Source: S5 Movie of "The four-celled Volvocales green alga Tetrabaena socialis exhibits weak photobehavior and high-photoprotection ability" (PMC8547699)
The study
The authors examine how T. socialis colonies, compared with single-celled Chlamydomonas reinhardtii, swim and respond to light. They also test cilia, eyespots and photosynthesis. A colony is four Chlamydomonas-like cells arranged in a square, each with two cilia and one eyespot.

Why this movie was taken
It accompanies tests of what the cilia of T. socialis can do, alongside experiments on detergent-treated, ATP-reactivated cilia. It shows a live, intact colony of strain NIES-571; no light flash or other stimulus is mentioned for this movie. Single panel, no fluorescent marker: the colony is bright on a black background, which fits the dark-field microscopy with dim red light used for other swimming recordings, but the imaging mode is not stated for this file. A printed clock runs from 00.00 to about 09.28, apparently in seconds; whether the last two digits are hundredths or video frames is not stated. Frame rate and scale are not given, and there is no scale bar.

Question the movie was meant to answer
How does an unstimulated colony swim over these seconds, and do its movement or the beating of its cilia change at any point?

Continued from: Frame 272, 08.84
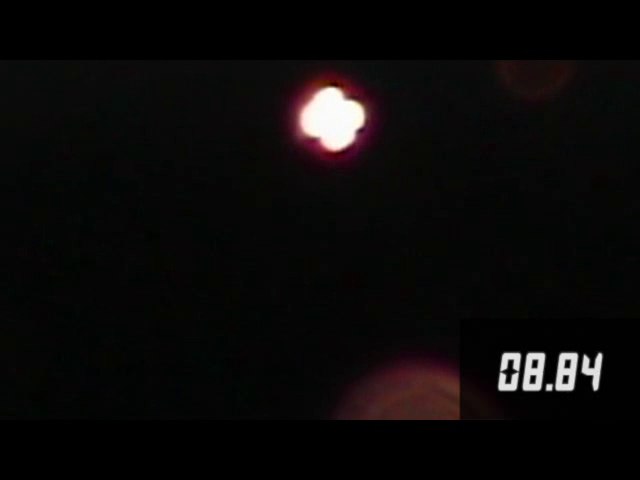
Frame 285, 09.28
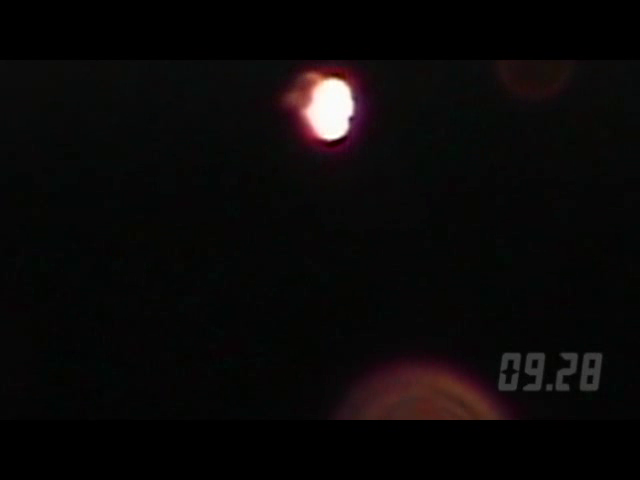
The colony is still moving slowly, and its active cilia mainly tip it back into side view. Over 0.44 s the four-cell square narrows to an oblong profile with a notched rear edge. Cilia emerge from the opposite side: a short point by 08.98, separate streaks at 09.08 and 09.21, then a blurred, arched tuft at 09.28. Their quick return supports the idea that orientation, not a pause, hid them at 08.84.

The colony shifts only a little over 15% of its width, about a quarter of its early pace, mostly along the profile's long axis rather than straight toward the ciliated face. This fits tilting and unequal pull better than effective forward swimming, or any backward thrust.

The movie thus shows fast forward swimming, a stop of both travel and roll at about 01.7–01.95, a long near-stall, then a return to rolling forward swimming that peaks between about 06.0 and 07.3 while the colony leaves focus, and a second slowing. Weaker or poorly matched strokes probably contribute to the slow phases, but contact with the glass remains possible, and no sustained switch to the symmetric waveform is demonstrated.

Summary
A Tetrabaena colony swims by adding up the thrust of eight cilia on four cells joined by matrix. If thrust is unequal across the anterior face it turns, and angled strokes can roll it. From 00.00 to about 01.27 the colony swam toward its ciliated face at about 1.6–2.0 of its widths per second while cilia alternated between extended and folded shapes, as expected for a breaststroke-like beat. Its heading swung most clearly between 00.80 and 01.27. It then showed its square face, and by about 01.95 it had lost both travel and roll while staying in focus. Until about 03.94 it moved at roughly a tenth of its early pace, tilting between face and side views with active, sometimes wavy, cilia. Forward travel then returned gradually. From about 05.2 to 07.3 it rolled clockwise at about 110° per second and reached about two thirds of its early sideways pace, going out of focus from about 06.2, so it was also moving in depth. After 07.34 travel and roll faded together; it tipped again and came partly back into focus by 08.84. No clear backward swimming was seen in the plane of view. Weaker or poorly matched strokes probably explain the slow phases, though contact with the glass may contribute.

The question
The movie answers this partly. Movement clearly changes, with no mentioned stimulus: forward swimming, near-stall, recovery of rolling forward swimming, and a second slowing. The first stall is best supported as real, because roll stopped with travel, the cells stayed sharp, and the side views near 02.74–02.94 should have revealed forward swimming. The second is less certain, because the colony was moving in depth. Whether ciliary beating changes is unresolved. Cilia are wavy or doubly bent at 02.64–02.97 and 04.14–04.50, which could be a waveform change, but zigzags also appear during fast swimming at 00.03–00.10. In the paper's high-speed recording of another colony, ciliary poses repeat about 20 times per second, so about 30 frames per second undersamples the beat. The cilia move whenever they can be followed, and no sustained symmetric waveform or reversal is shown.

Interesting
1. Fast swimming gives way to a stall of over two seconds, then recovers, without a mentioned cue. This could be a spontaneous motility state or contact with glass. Chlamydomonas switches spontaneously to its symmetric waveform about 0.085 times per second [PMC11621555], but this colony did not visibly reverse. I am fairly sure of the first slowing, unsure of its cause. Tracking many colonies in three dimensions, in deep and shallow chambers, would separate these.

2. During the near-stall, cilia carry double bends in many frames (04.14–04.50), and straight ones return as speed recovers (05.17–05.91). Single cells, or single cilia, might change waveform alone, too few to reverse the colony. Confidence is low, because viewing angle changes too. Imaging at several hundred frames per second, with external calcium lowered or a calcium reporter in the cells, would test this.

3. Roll and travel stop nearly together at 01.70–01.95, are both active from 05.3 to 07.3, and fade together after 07.34, so the same angled strokes may supply both. After 08.0 the colony returns toward focus; it could have turned round or been pushed backward in depth. Confidence is moderate for the link, low for the return. Three-dimensional tracking with resolved stroke planes could test both.

